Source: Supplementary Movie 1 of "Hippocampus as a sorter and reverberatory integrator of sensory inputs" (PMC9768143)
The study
The authors train mice to associate a light cue (CS, 15 s) with a mild footshock (US, 3 s, at the end of the cue), record hippocampal neurons during learning, and test the role of NMDA receptors in area CA3.

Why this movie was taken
It is a representative recording from freely moving animals, played at 5x speed. Left: control mouse (Ctrl, floxed-NR1 littermate). Right: KO mouse (CA3-NR1 KO, lacking NMDA receptors in CA3). Small upper panels appear to show the chamber; large lower panels show calcium imaging. Excitatory neurons express the calcium sensor G-CaMP7 (shown in grey, brighter when calcium rises), imaged at 20 Hz through an implanted 1 mm GRIN lens. The text cites the movie with CA1 data, so the region is probably CA1. Training is 150 s acclimation, then ten cue-shock pairings at 30 s intervals; a label names the phase (ITI-1, ITI-2: first and second 15 s of each interval) above a clock (apparently min:s). A title card comes first. No scale bar is visible in the frames supplied.

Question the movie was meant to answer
How does hippocampal calcium activity behave across the phases of training, and does it differ between the two genotypes?

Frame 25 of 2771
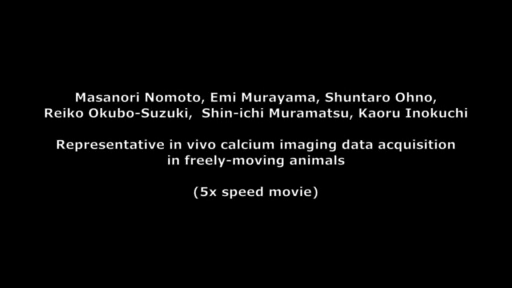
The system is the mouse hippocampal circuit as it learns that a light predicts a footshock. CA3 pyramidal neurons receive input from the dentate gyrus and entorhinal cortex, excite one another through recurrent synapses, and drive CA1 pyramidal neurons, probably the cells imaged here, through the Schaffer collaterals. CA1 also receives entorhinal input directly, so it should stay active even if CA3 is altered.

NMDA receptors open only when glutamate binds while the postsynaptic membrane is depolarised. The calcium they admit can then strengthen synapses between cells that fire together. Deleting the obligatory NR1 subunit in CA3 removes these receptors there but leaves fast AMPA-receptor transmission, so the knockout mainly tests whether CA3 plasticity shapes the downstream ensembles during learning.

When an excitatory neuron fires a burst, calcium enters through voltage-gated channels and G-CaMP7 brightens, then dims over a second or so as calcium is cleared. Each flash therefore reports recent firing, not single spikes, and at 5x playback will look especially brief.

No neuron or animal is visible yet: the title card only states that the recordings come from freely moving animals. The baseline activity of either genotype is still unknown, and the acclimation period should supply it.

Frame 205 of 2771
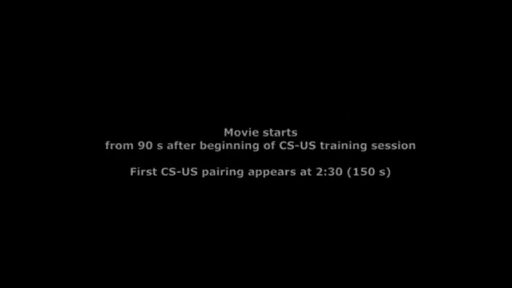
The mice have not yet been shown on screen, but this second card fixes what their hippocampus will have experienced when they are: 90 s in the chamber and no cue-shock pairing, with the first due at 2:30. The movie therefore offers only the last 60 s of acclimation as baseline, about 12 s of playback, rather than the whole 150 s.

By 90 s the first reaction to a new place is probably easing, and in other work CA1 place cells form spatial fields within minutes of entering a new environment. Baseline flashes should thus mostly reflect exploration, position and arousal, not the light-shock association. CA3 may already be storing the context, however, and that fast storage is thought to need its NMDA receptors. A genotype difference before 2:30 could therefore reflect context encoding, movement, or uneven sensor expression and lens placement, and would not by itself show a cue-learning deficit.

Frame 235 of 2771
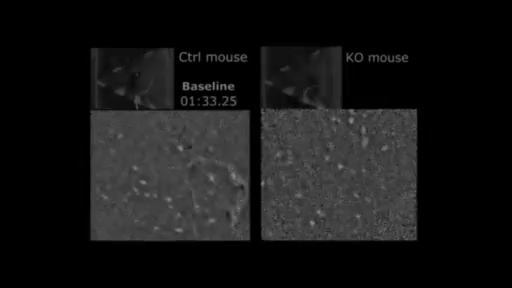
Before any cue or shock, excitatory neurons are already active in both mice: at 1:33 of baseline, a dozen or more separate cell-sized spots are bright with G-CaMP7 in each field, while most of the tissue stays dim. Such sparse firing is typical of CA1, where inhibitory interneurons let only the most strongly driven pyramidal cells burst. The active cells are scattered, which fits other work showing that CA1 neighbours need not encode neighbouring places.

The knockout's activity supports the earlier expectation that losing CA3 NMDA receptors does not silence the circuit. AMPA-receptor transmission from CA3 and direct entorhinal input probably sustain it. One moment cannot compare firing rates or synchrony, and the knockout's grainier background may hide weak transients.

In the control, the branching line is probably a blood vessel; its paired bright and dark edges suggest slight brain movement rather than neuronal calcium.

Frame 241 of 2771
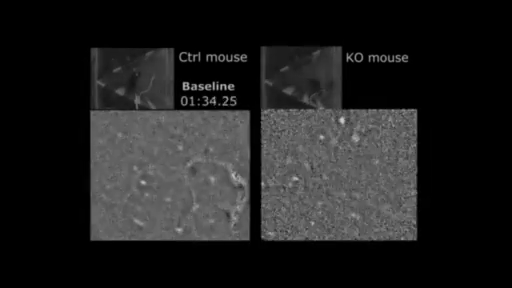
Over about one second of baseline, the set of active neurons partly turns over in both mice, with no cue or shock to drive it. In the control, many of the cells that were bright have faded to faint spots in the same places. This fits G-CaMP7 dimming as calcium is pumped out after a burst. A few cells stay bright, so they probably kept firing, and one near the lower edge has newly brightened. In the knockout, several earlier flashes are gone and others have appeared, mainly near the top of the field.

This turnover suggests brief bursts passing between small groups of pyramidal cells, probably as position, movement and inhibition change. Basic recruitment of such groups therefore persists without CA3 NMDA receptors, though one second cannot show whether their timing or co-activity is normal. The whole-field brightening in both panels at once is probably the movie fading in, not a shared calcium rise.

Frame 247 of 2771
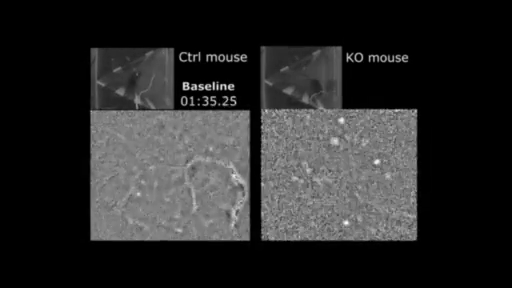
The control's recent bursts die away while the knockout keeps a similar number of neurons firing by recruiting new ones as others fade. Most of the control cells that were bright a second ago have sunk almost into the background, as expected when firing stops and calcium is cleared; one small spot in the left half stands out as probably a fresh burst.

In the knockout, a cell in the right half that was barely visible becomes bright within half a second and is still bright at one second. This fast rise and slower decay fits a burst opening voltage-gated calcium channels, followed by slower pumping. Another cell low in the field also lights up, while one near the top stays active and its neighbours fade.

CA1, if this is CA1, can evidently still be driven strongly without CA3 NMDA receptors. The mice behave independently, and the knockout shifts slightly while the control's body barely moves, so this contrast need not reflect genotype. The control's sharper vessel outline probably reflects small tissue motion.

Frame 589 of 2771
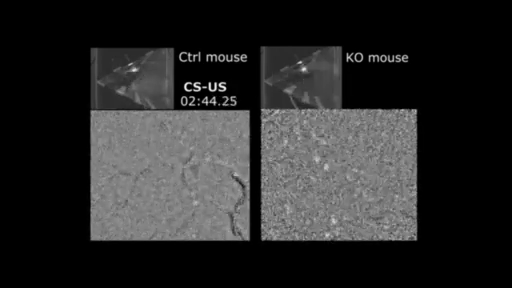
The first light cue coincides with widespread recruitment of excitatory neurons in the knockout, but not in the control. During baseline the knockout at first stayed nearly still and its cells fell almost silent (2:12-2:15). From about 2:22 it began to move, and roughly a dozen cells were already bursting before the light. About two seconds into the cue, at 2:32, dozens are bright with G-CaMP7 while the control stays near its baseline of eight or ten, so co-activation on this scale does not need CA3 NMDA receptors. The knockout is also moving near the lamp, so light, arousal and locomotion could all contribute. No association yet exists to recall.

The control can recruit as many as twenty cells without any cue, as at 1:44. Around 2:40 about a dozen are active, but from 2:42, when the shock should begin, to 2:44 it is almost silent. The knockout thins more gradually to a few cells. Tissue motion is a weak explanation: at 2:14 the control's vessel branches stood out far more sharply, yet many cells stayed visible. Inhibition recruited by the shock is a possible cause.

The control's large vessel has darkened since 2:21, so a change in blood volume or vessel width may add to the motion proposed earlier.

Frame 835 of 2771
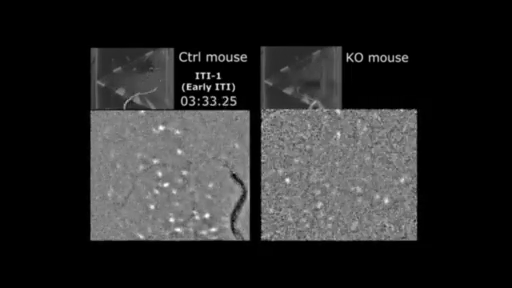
The control's excitatory neurons now fire widely after each shock, rebounding from the quiet that accompanies it. At 2:49, about four seconds after the first shock should have ended, some thirty cells are bright with G-CaMP7, and about twenty at 2:52. Activity continues in changing cells through the interval, falls to a few by 3:24 late in the second cue, then climbs past twenty at 3:32-3:33, within about three seconds of the second shock. The bright cells at 3:33 are largely in different places from those at 2:52, so this looks like recruitment of shifting groups rather than replay of one fixed set.

In other work on trace fear conditioning, CA1 calcium stays raised over the 20 s after a footshock (PMC10875141), so a lasting response is plausible here. Shock-driven arousal, perhaps through noradrenergic or dopaminergic input, could raise excitability for many seconds. Movement is a strong alternative: the control runs around the time of the shock, and locomotion raises CA1 firing in other work.

The knockout, which moves about through much of the interval, stays active in every phase, thinning only partly around the second shock, and has only a few clear cells at 3:33. Two pairings cannot yet establish a genotype difference.

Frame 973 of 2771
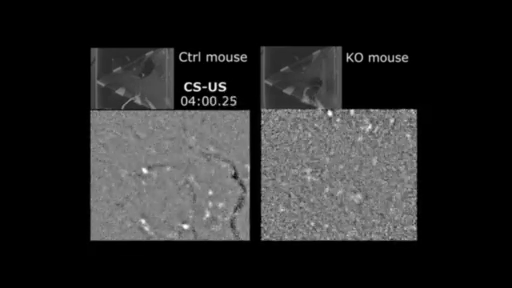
After the second shock, excitatory neurons stay highly active for over ten seconds in both mice, with the knockout reaching its peak later. In the control, dozens of cells are bright with G-CaMP7 through 3:42, fewer by 3:51, and fewer than a dozen at 4:00, with mostly different cells bright each time. The mouse shifts posture but stays in one part of the chamber, so travel between places is a weaker explanation for this turnover than I suggested. Slowly fading arousal, head movement or internally generated sequences could each drive it.

The knockout goes from a few clear cells at 3:34 to about twenty by 3:39 and again at 3:44, and scattered groups remain active through 3:55 while it moves about. Its handful at 3:33 therefore only preceded the response. A broad post-shock increase lasting many seconds seems possible without CA3 NMDA receptors, though locomotion may contribute.

At 4:00.25 the third cue has barely begun, so G-CaMP7 still mainly reports firing from before the light. The control's vessel has paled, arguing against steady widening.

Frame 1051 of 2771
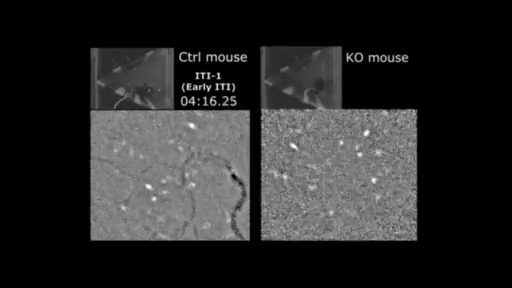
The control's excitatory neurons respond in modest waves during the third cue, nearly fall silent around the shock, then recover. From eight to eleven cells in the first seconds, about fifteen are bright with G-CaMP7 at 4:06; a few remain at 4:09, and about a dozen return at 4:11. The mouse stays put, so locomotion is not needed for these changes; the light, arousal or spontaneous activity could drive them. Most active cells change, yet one beside a branch of the vessel appears active repeatedly through the cue.

At 4:13-4:14, when the shock should be on, the mouse has run past the lamp but almost every cell is dim, as around the first shock. This weakens my earlier proposal that locomotion explains the control's high activity. The vessel branches look no sharper than earlier in the cue, so gross tissue motion is a poor explanation. In other work an aversive air puff suppresses about a quarter of CA1 pyramidal cells and excites many interneurons (PMC10611787), so inhibition may contribute. About ten cells are active again by 4:16.

The knockout, moving as the light comes on, recruits about fifteen cells at 4:02, far fewer than in its first cue. It is almost silent at 4:12 but has about a dozen active cells again at 4:14, so its dip looks briefer.

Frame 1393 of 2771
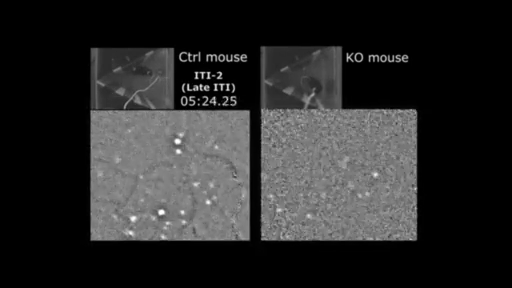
In the control, excitatory firing builds over several seconds after each shock, peaks, and then thins in changing groups. After the third shock it grows from about ten cells bright with G-CaMP7 at 4:16 to more than twenty-five by 4:23, and stays near twenty until 4:32. It thins to a few around the fourth shock and is still low at 5:01-5:02, then reaches nearly thirty at 5:05 and about ten by 5:12. A shock or its ending therefore seems to be followed by a delayed rebound, which returning excitation after inhibition, arousal or the burst of running could produce.

The control holds almost the same posture at 5:13 and 5:24, possibly freezing, yet largely different cells are active. Walking through place fields probably cannot explain that. Internally generated activity, such as the sharp-wave ripples known from immobile rodents, could, but calcium imaging cannot identify ripples.

The knockout rises sooner after the third shock, with some twenty-five cells at 4:18, and gathers another large group at 4:34. Its response to the fourth is weaker, at about fifteen, and only a few mostly faint cells remain at 5:24.

The control's vessel darkens at both shocks and recovers within several seconds, so transient blood-volume change or brain motion fits better than steady change.

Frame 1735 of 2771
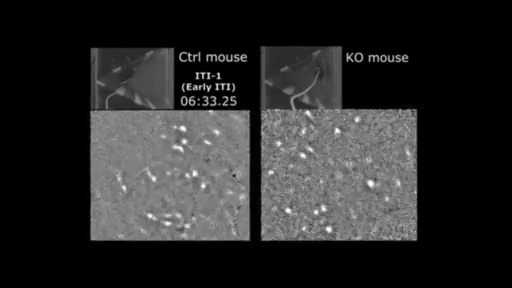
The sixth shock is followed by strong excitatory recruitment in both mice, while after the fifth only the knockout responds clearly. At 5:46-5:48 about fifteen knockout cells are bright with G-CaMP7; the control has fewer than ten, and almost none by 5:59. Losing CA3 NMDA receptors therefore does not always mean the weaker response.

The sixth cue then recruits both. Within one to two seconds of the light, the control goes from about six cells to about fifteen, and the knockout reaches a similar number at 6:17, without either visibly changing place. Light-evoked or learned drive could explain this, though activity sinks back to a handful within several seconds, before the shock.

The control barely changes place or posture from 5:55 to 6:15, possibly freezing, and stillness there goes with quiet. Its cue response shows that a still mouse can nevertheless recruit cells. By 6:33, about three seconds after the shock, it has moved and more than twenty cells are bright; locomotion or shock-driven arousal could each explain the surge. Streaking of several cells suggests tissue motion, which may exaggerate it.

The knockout rises from a handful late in the cue to about twenty at 6:33, also after moving. A large post-shock response evidently survives without CA3 NMDA receptors.

The control's vessel again dims at both shocks and is already pale by 6:33.

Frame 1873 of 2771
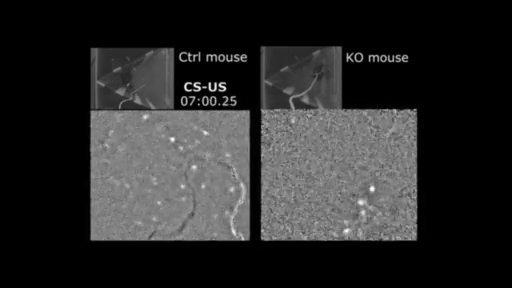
The control's excitatory neurons sustain their surge after the sixth shock longer than the knockout's. In the control, more than twenty cells are bright with G-CaMP7 from 6:33 to 6:37, and about thirty at 6:41-6:42, about twelve seconds after the shock, with largely different cells active. These differences suggest continued firing across shifting groups, since calcium from one burst would mostly have cleared. By 6:47 fewer than ten are bright, though the mouse has held nearly the same place and posture since 6:42. Fading arousal or returning inhibition could explain this fall; activity then fluctuates, with one cell beside the vessel bright at both 6:51 and 6:56.

The knockout peaks at 6:34 and has about ten mostly faint cells by 6:37. A smaller group fires at 6:43-6:46, then only one to a few cells from 6:47 to 6:56, so it no longer stays active in every phase as it did early in training. Losing CA3 NMDA receptors may shorten post-shock activity, but its response to the second shock outlasted ten seconds, and its stillness and noisier recording also fit.

At 7:00.25 a small neighbouring group fires in the knockout, too close to cue onset to credit the light.

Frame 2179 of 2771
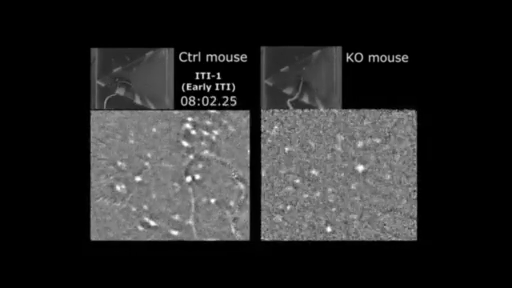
The last two shocks rank the mice in opposite orders. After the seventh, the knockout leads: about fifteen cells are bright with G-CaMP7 from 7:16 to 7:20, while the control stays nearly silent until 7:18 and then reaches only about a dozen. After the eighth, both respond and the control is stronger. At 8:02, about two seconds later, more than twenty-five control neurons are bright, many crowded near the top of the field, while the knockout goes from almost no active cells at 7:51 to more than ten, many faint. Both mice have just moved, so locomotion and arousal remain entangled; elongated cells in the control suggest tissue motion too. Post-shock recruitment thus varies between trials in either genotype.

The seventh cue also engages both. The knockout has about a dozen active cells at 7:04 but almost none by 7:10, and the control climbs to about twenty at 7:09 while barely moving. Light-evoked, learned or spontaneous firing could explain this.

The eighth cue is less informative. The control's dozen cells at 7:51 hardly exceed the eleven to thirteen already active at 7:42-7:44, so that activity began before the light. The knockout, nearly still, shows only a brief small group at 7:46. Its cue response therefore varies too, perhaps with movement, though noise could hide weak bursts.

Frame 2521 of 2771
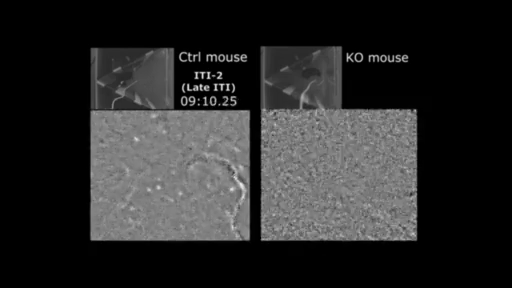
The ninth cue switches on excitatory neurons in both mice, and the control keeps firing longer. After the eighth shock's surge, the control falls to about eight bright cells at 8:13 and three or four at 8:24. By 8:32, within two seconds of the light, about twenty control cells and fifteen knockout cells are bright with G-CaMP7. The knockout's have mostly gone by 8:34, while more than twenty control cells remain lit at 8:36. Neither mouse visibly changes place, so locomotion is a poor explanation. The rapid onset fits a response to a light that now predicts shock, though a purely sensory or arousal response would look alike.

Around the shock, from 8:42 to 8:44, the control is almost silent again. It then has about fifteen active cells at 8:47, mostly different ones, and about thirty at 8:49. The knockout reaches about fifteen by 8:48 and again around 8:54-8:55, so both cue and shock still recruit its ensemble. Each mouse keeps changing groups active for some ten seconds after the shock and then quiets while staying in one area; by 9:10 the control has a few faint cells and none stand out in the knockout.

Losing CA3 NMDA receptors may shorten the cue response, but this is one trial.

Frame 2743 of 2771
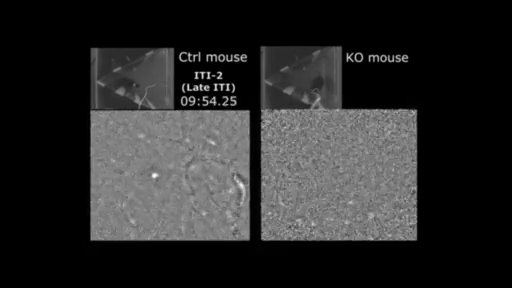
The knockout recruits excitatory neurons after the tenth cue comes on, whereas the control's rise starts before it. The control goes from about seven cells bright with G-CaMP7 at 9:12 to about fifteen at 9:13, peaks near twenty at 9:15-9:16 and is down to about five by 9:19. The light cannot have started this; anticipation is conceivable, but earlier cues showed no consistent lead, so spontaneous activity is more likely.

The knockout has almost no active cells before the light, about ten at 9:16-9:17 and about twenty at 9:19-9:20. This argues against bleaching as a cause of its quiet, and a cue response so late in training weakens novelty as the explanation for its first one. It shifts near the lamp, however, so movement may contribute. By 9:27 it is nearly silent.

The control is almost silent at 9:28-9:29, around the shock. Recruitment then returns in both mice, at about eighteen cells in the control and some twenty in the knockout by 9:35, so the two are about equally strong.

Firing thins to a few, changing cells from about 9:41, with a partial return in the control at 9:50-9:52, while both mice stay nearly still. Fading arousal or returning inhibition fits the overall decline. CA3 NMDA receptors therefore seem unnecessary for recruitment itself; one mouse per genotype cannot settle subtler roles.

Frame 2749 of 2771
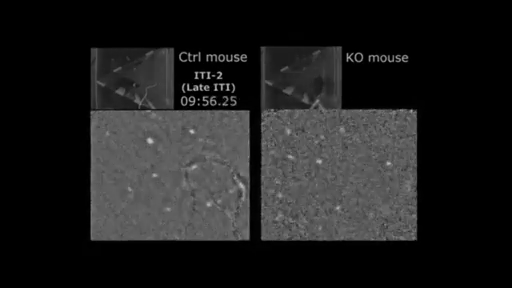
Excitatory neurons fire in a fresh burst of scattered activity in both mice, about 25 s after the last shock and with no light on. The control goes from one strong cell to about ten with bright G-CaMP7 within a second. The knockout, which had only faint candidates, reaches about seven or eight. Activity can thus rise again spontaneously late in the interval, as it did in the control a few seconds earlier.

Over the next second, many of the same cells stay lit as calcium clears, while some fade and a few new ones join. The control holds its posture, so internally generated population events are plausible. The knockout's tether shifts, so head movement may contribute there.

Near-simultaneous recruitment thus does not require CA3 NMDA receptors. It also cautions against crediting every cue-period rise to the light. The shared dimming of both fields is the movie fading out.

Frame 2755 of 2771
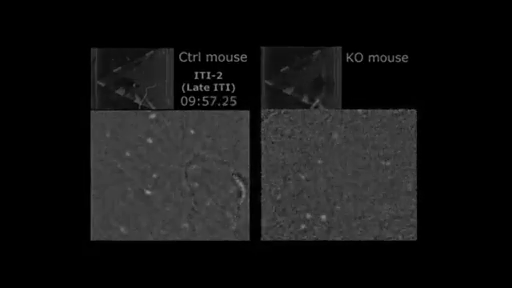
The late-interval burst passes to new excitatory neurons rather than ending as one shared event. In the control, about four cells keep a G-CaMP7 signal from a second ago, several others have faded, and about five light up in new places. In the knockout, most earlier cells sink toward the background, including one on the right that is now a faint trace, while three close neighbours low in the field switch on. Because the movie is fading out, the new signals must be real rises in calcium, whereas some of the apparent losses may not be.

This staggered recruitment makes a single population event, which I suggested last time, less likely; successive small groups, shaped by shifting excitation and inhibition, fit better. The control holds its posture, while the knockout's tether shifts slightly, so small head movements could contribute there. Turnover within a second therefore persists after ten pairings and without CA3 NMDA receptors. Whether these groups carry the memory cannot be read from the movie.

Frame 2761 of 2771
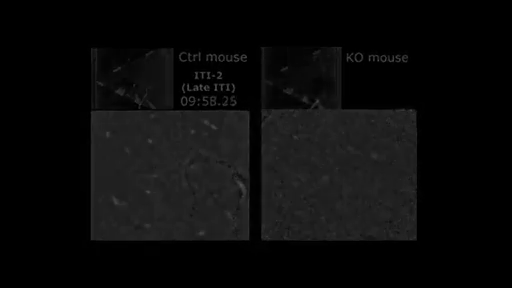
The control's excitatory neurons keep handing activity on as the recording ends, while the knockout's small group falls quiet. In the control, several cells lit a second ago have faded to faint spots in the same places, as expected when firing stops and calcium is pumped out. About five others show new or stronger G-CaMP7 signal, including an adjacent pair near the top and an elongated one at lower left. These rises oppose the movie's fade-out, so they are probably real bursts, and they support successive small groups over one shared event.

In the knockout, the three close neighbours that had just switched on can no longer be made out, and only a broad, faint patch remains on the right. Calcium clearance probably contributes, but the fade-out and compression could hide weak cells. This last second therefore cannot show that losing CA3 NMDA receptors shortens activity, though turnover within the control clearly continues while its body stays in place.

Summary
CA3 drives CA1, the probable imaging site, through fast AMPA-receptor transmission. Its NMDA receptors chiefly enable plasticity, so their loss need not silence CA1. At baseline both mice fired sparse, quickly changing groups of excitatory neurons, reported by G-CaMP7; the control reached about twenty cells at 1:44 with no cue. In the first cue (2:32) the knockout, already moving, recruited dozens of cells while the control stayed at baseline.

Both mice usually fired widely after shocks, often peaking within about five seconds, in changing cells. Either could be stronger: the knockout after the fifth and seventh (5:46, 7:17), the control after the eighth and ninth (8:02, 8:49), and the two alike after the sixth and tenth (6:33, 9:35), although the control lasted longer after the sixth. Cue responses were irregular in both, clearest in the sixth (6:16-6:17) and ninth (8:32).

The control dimmed around the shock itself in nearly every trial, often almost to silence (2:43, 4:14, 8:44, 9:29). Late in training the knockout was quieter between trials, as both mice moved less, yet it still responded to cues and shocks. Arousal, movement, inhibition and internal dynamics probably shaped these shifts.

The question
The movie answers this partly. Hippocampal activity changes with training phase: approximate counts of bright cells, averaged over ten trials, rise from about ten before the cue in the control and eight in the knockout to about fifteen in both during the seconds after the shock. Responses to the light are weaker and less regular. The genotypes overlap in strength and, on average, in duration of the post-shock response, so CA3 NMDA receptors are not required for recruitment, and no consistent loss of strength or persistence is visible. The clearest contrast is during the shock: control counts roughly halve (about nine to four, falling in nine of ten trials), while the knockout's show no consistent drop. Knockout activity late in the interval also falls from about fourteen cells in the first three trials to about five in the last five, against roughly twelve to eight in the control. One mouse per genotype, a noisier knockout recording and differing movement prevent a firm conclusion. Synchrony and memory content cannot be judged from such counts.

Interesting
Control neurons change identity while posture barely changes (5:13-5:24), and across the recording the active pattern is mostly replaced within about four seconds. This could be internally generated sequences or sharp-wave ripple activity; in other work footshock increases ripples (PMC10875141). I am fairly sure of the turnover, unsure of the cause. Simultaneous field-potential recording and head tracking could test it.

Control cells fade around the shock although the mouse runs, then rebound. Shock may recruit inhibitory interneurons, as aversive air puffs do in CA1 (PMC10611787). Vessel branches are no sharper then than at other times, which makes gross tissue motion unlikely, but small motion could still hide transients. Confidence is moderate for the dip, low for its cause and for a difference from the knockout. Motion-corrected, shock-aligned averages in more mice, with interneuron imaging and silencing, could test it.

The control rises about two seconds before the tenth cue (9:13), and both mice rise at about 9:55, five seconds before another cue would have been due. Hippocampal neurons might be timing the interval, yet the other cues show no consistent rise before the light, so chance is likelier. Confidence is very low. Randomised intervals and omitted cues, with movement controlled, would separate timing from spontaneous activity.

